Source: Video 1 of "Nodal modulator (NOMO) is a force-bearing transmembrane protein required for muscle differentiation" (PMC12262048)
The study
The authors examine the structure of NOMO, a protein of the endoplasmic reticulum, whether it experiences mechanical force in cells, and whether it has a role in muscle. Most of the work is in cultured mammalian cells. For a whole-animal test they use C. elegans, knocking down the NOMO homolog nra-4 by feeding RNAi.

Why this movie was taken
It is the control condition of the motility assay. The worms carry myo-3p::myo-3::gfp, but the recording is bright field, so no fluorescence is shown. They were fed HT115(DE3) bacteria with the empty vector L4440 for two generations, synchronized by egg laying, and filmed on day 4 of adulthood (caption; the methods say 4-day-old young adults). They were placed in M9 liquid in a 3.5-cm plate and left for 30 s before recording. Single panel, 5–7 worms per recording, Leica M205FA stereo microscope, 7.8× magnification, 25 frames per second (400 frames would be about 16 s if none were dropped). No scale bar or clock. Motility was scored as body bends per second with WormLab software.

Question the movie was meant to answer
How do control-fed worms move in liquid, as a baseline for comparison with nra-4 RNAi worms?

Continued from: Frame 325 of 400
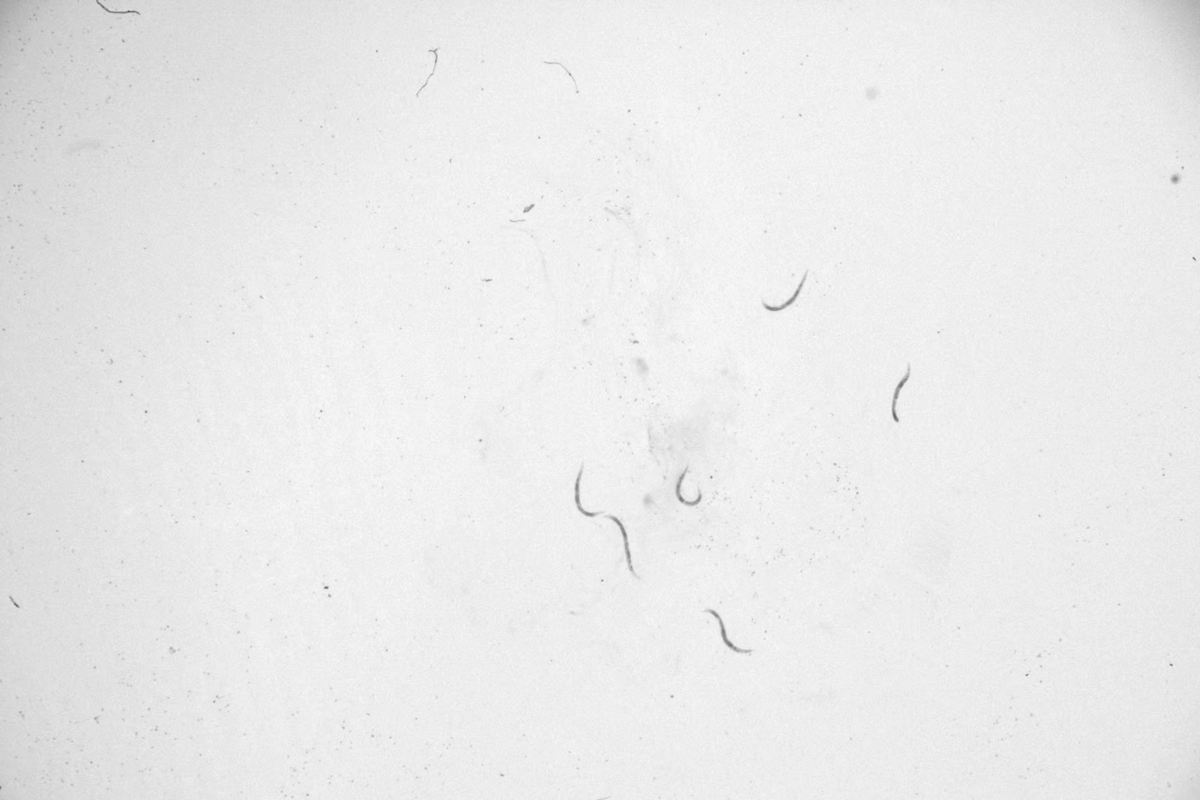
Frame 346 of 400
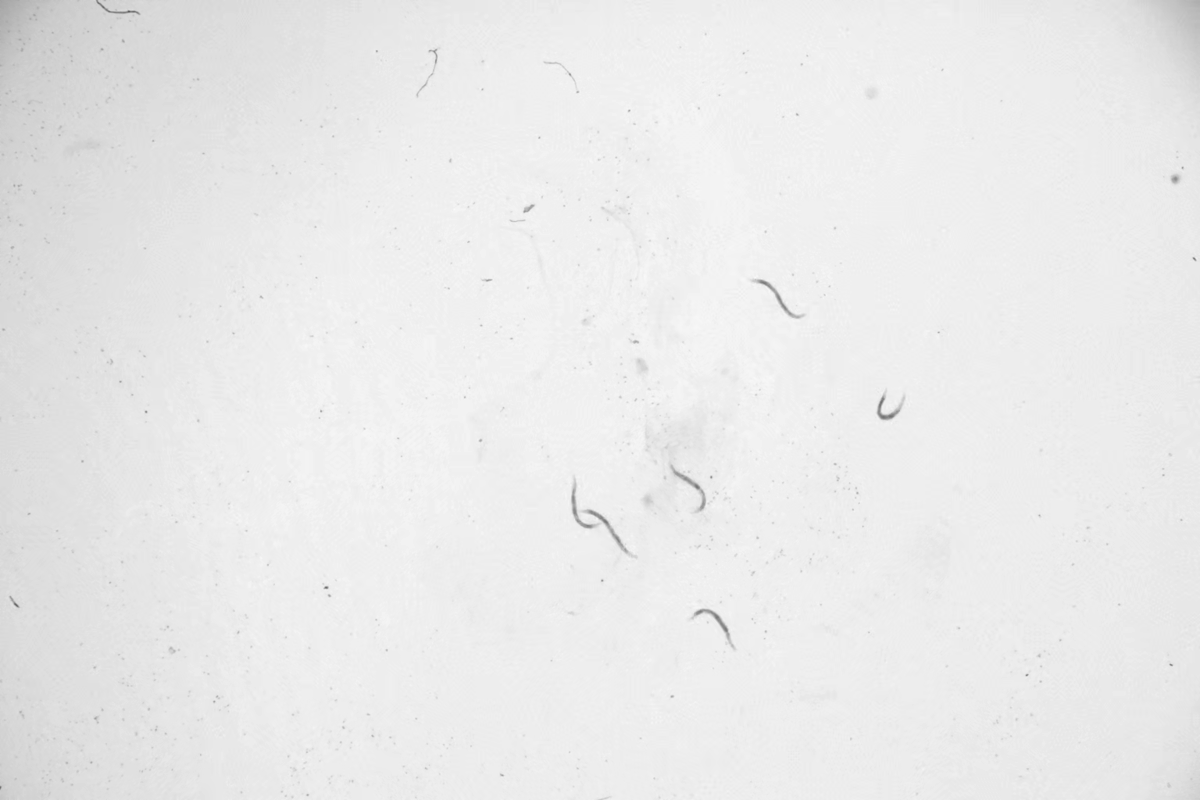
The same motor circuit now runs at two rates, and the slower one goes with unequal bending. The central worm repeats successive shapes about every 14–15 frames, near 1.7 cycles per second if none were dropped, and the uppermost every 12–13, near 2. Each curls into a ring or deep hook on one side for 8–10 frames but makes only a shallow, 4-frame opposite bend. Sustained drive to one muscle side probably lengthens these strokes, as proposed earlier for the central worm, and quick release still argues against fatigue.

The left and lower-middle worms repeat shapes every 10–11 frames, about 2.4 per second, and keep a fixed phase for two cycles while their ends meet and finally overlap. Other studies report that crowded swimming worms can synchronize through contact, so coupling is possible here. Yet these two had already bent in step for about five cycles some 3 s earlier, while roughly one to two body lengths apart and in step with the central worm too, so similar independent rates suffice. Their overlap could also confuse automated tracking.

The rightmost worm narrows into a hairpin, opens along a sharply rotated axis within about seven frames, then folds the same way again. The folds come 11–12 frames apart, so it is probably cycling normally with a strong one-sided bias and some body roll.

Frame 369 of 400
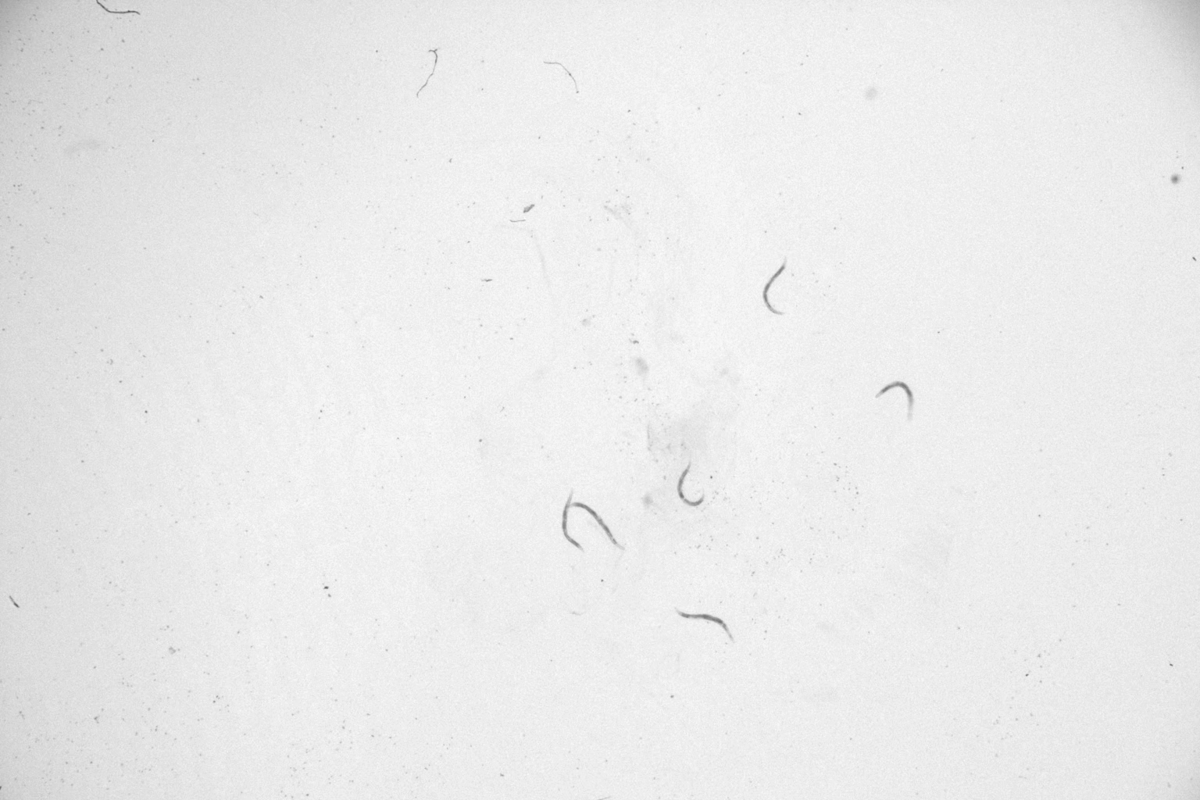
The motor circuits keep their two rates apart, and the slow group remains biased to one side. The uppermost and central worms repeat successive shapes after 15 frames, about 1.7 cycles per second if none were dropped, each with a deep bend on one side and a shallow return. The uppermost closes into a ring, opens within four frames along a steeper axis, then bends the same way less deeply and its next cycle shortens to about 10 frames, so its one-sided drive may be easing after the turn.

The left and lower-middle worms hold the same phase for two more cycles, bending apart and then overlapping every 11–12 frames. Because they also matched when well apart, these cycles do not show coupling through contact or flow. The lower-right worm, well clear of both, keeps much the same period until its last, flatter stroke, so contact is not needed to set the rate.

The rightmost worm leaves its folding for open bends toward both sides, and its prompt reversals again argue against weak muscle.

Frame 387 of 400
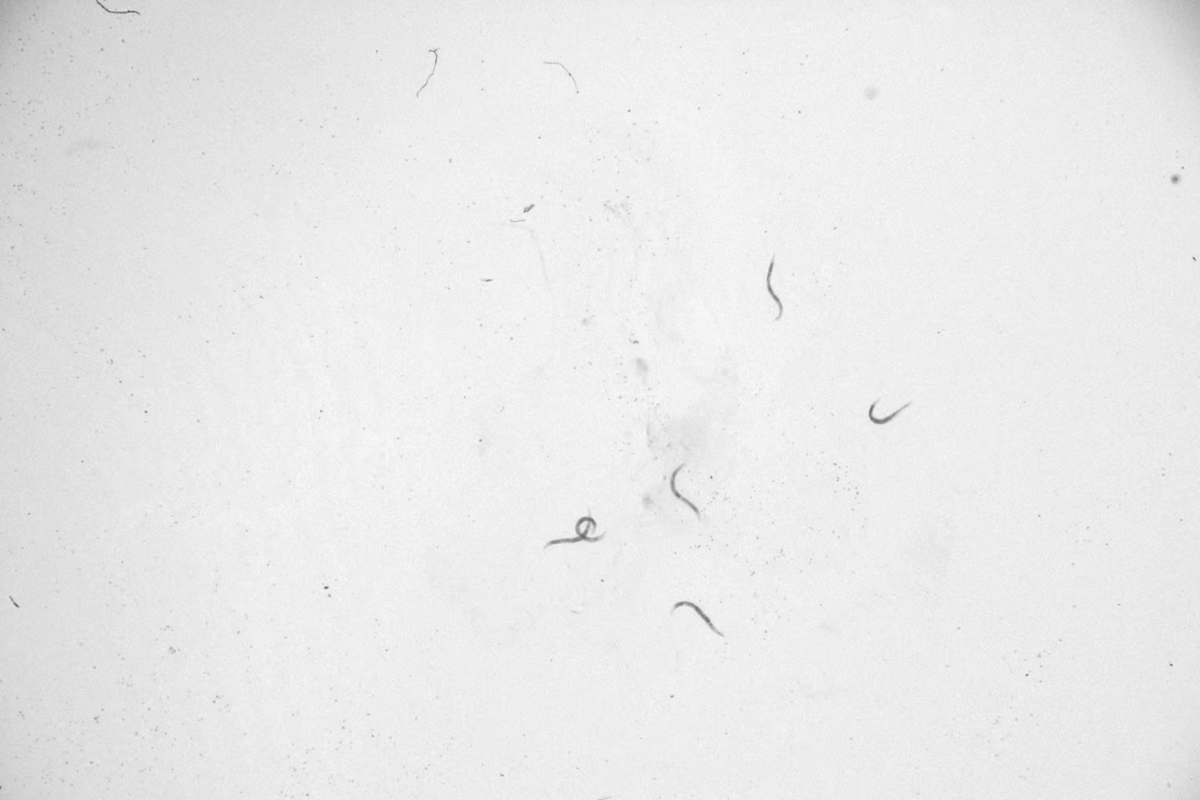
The paired left and lower-middle worms stop moving as a matched pair. The lower-middle worm's head crosses the left worm's body and curls around its rear half, closing into a ring for about the last five frames while its own tail trails outside. The left worm's thin tail pokes out through the ring and its head end stays free. Motor drive to one muscle side of the lower-middle worm probably outlasts its half-cycle again. Touch could have triggered the coil, but this worm also coiled when it was well clear of others. The overlap would challenge automated scoring.

The uppermost worm begins to swim backward partway through: its bends now start at the thin tail and run toward the head, and it drifts tail-first. The switch follows two quicker cycles of about 10 frames or less, so its slow strokes had already ended.

The central worm still takes 14–15 frames, about 1.7–1.8 cycles per second if none were dropped. It now makes clearer bends to the opposite side, though the other side still bends longer and deeper, so unequal drive continues to fit its slower rate.

The rightmost worm repeats three successive shapes after 12 frames, near 2.1 per second, with deep bends to both sides, so its muscle still shortens and relaxes promptly late in the recording.

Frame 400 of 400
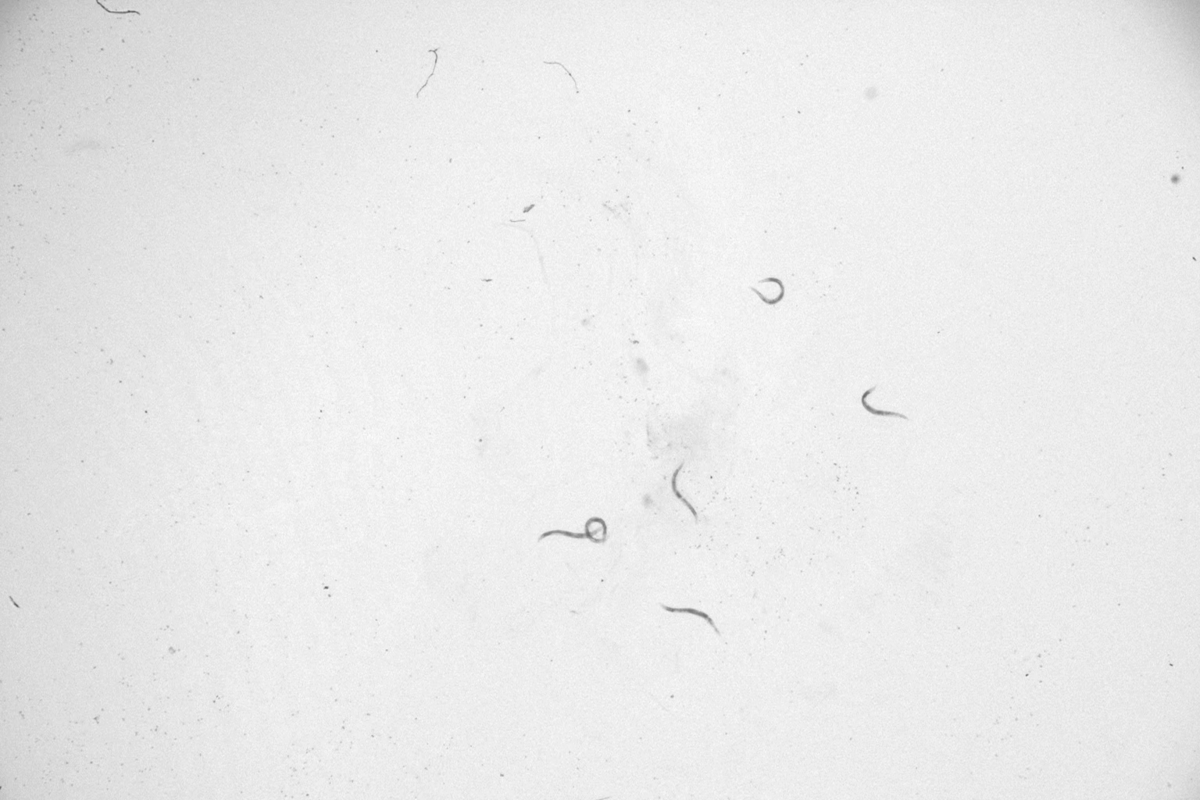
The motor circuit ends the recording still able to reverse quickly, though two worms hold one-sided contractions. In the overlapping pair, the lower-middle worm stays closed around the left worm throughout this interval, for about 0.7 s in all if no frames were dropped, longer than its solitary rings. The left worm's free head end bends one way, then the other. Its rhythm therefore continues, while entanglement may be adding to sustained motor drive in keeping the ring shut.

The uppermost worm is still swimming backward. Its tail hooks first, and the bend spreads toward the head until the body is a near-ring, without visible release. This ring is therefore tail-led and bends to the side opposite its earlier head-led coils. The rightmost passes its bend end to end, straightens, and hooks the same way again after 13 frames, consistent with a one-sided stroke within the ordinary rhythm.

The central worm bends to both sides and repeats after 13–14 frames, about 1.8–1.9 cycles per second, while the lower-right repeats after nine or ten, near 2.6. The worms are therefore not slowing together. The control baseline is thus roughly 2 cycles per second or a little more, interrupted by turns and brief backward swims, with no convincing muscle fatigue.

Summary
Swimming alternates contraction of dorsal and ventral body-wall muscle. Cholinergic motor neurons excite one side while GABAergic neurons relax the other, and the muscle bends a pressurized body through its cuticle attachments. All six worms swam throughout the recording, about 16 s if no frames were dropped. Bends reversed within 0.2–0.3 s from the start and travelled along the body, usually from head to tail, producing S-shapes between opposite Cs. Counted over the recording while each could be followed, five worms averaged 2.0–2.3 full cycles per second and the lower-middle worm about 1.6.

Deep one-sided coils interrupted this rhythm. The central worm coiled near 1 s and the lower-middle worm at about 3.4, 6.7, 7.9, 8.7 and 11.9 s, always toward the same side; the uppermost, rightmost and lower-right worms also coiled. Most solitary coils opened within 0.1–0.2 s, often along a new axis, probably because turning commands prolonged drive to one side. Three worms also swam backward, with waves running from tail to head: the rightmost (about 7–7.7 s), the lower-right (about 11.2–12 s) and the uppermost (from about 15 s). The first two then coiled head-first and swam off forward. At the end the lower-middle worm curled around the left worm and stayed ringed for about 0.7 s.

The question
Control-fed worms swim vigorously, with deep alternating bends at roughly 2 full cycles per second or slightly more, punctuated by turns and backward swims and without convincing fatigue. Frames 9–46 establish the rhythm, frames 179–186 show travelling waves in both directions, and frames 387–400 show prompt reversals late in the recording. Frame 90 shows a coil that pauses alternation.

The movie answers the baseline question clearly in kind but only partly in number. It shows six worms in one recording, and body roll and overlap obscure some strokes. WormLab's bends per second may also count half-cycles differently. It cannot show NRA-4's effect without the knockdown worms, nor separate muscle from neuromuscular function.

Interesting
1. Coils cluster in some worms, as in the lower-middle worm's three between about 6.5 and 9 s, and they pull its average to 1.6 cycles per second although it keeps near 2.3 between coils. The circuit may enter a turning state that lowers bend scores without muscle weakness. I am confident of the clustering, less of its cause. Longer recordings scoring coils separately, with calcium imaging or silencing of head motor neurons such as SMD and RIV, would test it.

2. Two backward swims, in the rightmost and lower-right worms, each ended in a head-led coil and a new heading, as in the reversal-and-omega-turn sequence of crawling worms (PMC3614513), whereas the lower-middle worm's coils arose during forward swimming. There may be two routes into a turn in liquid. Confidence is moderate, with two cases. Scoring wave direction in many worms, with command-neuron imaging, would test it.

3. Slow cycles went with a prolonged bend on one side. The uppermost worm took 15–17 frames per cycle when it curled deeply but 8–10 when its bends were balanced, and the central worm slowed to 13–16 frames late on with the same kind of asymmetry. Steering may lengthen one half-cycle rather than slow the whole rhythm. Confidence is moderate, with two worms. Muscle calcium imaging on both sides would test it.

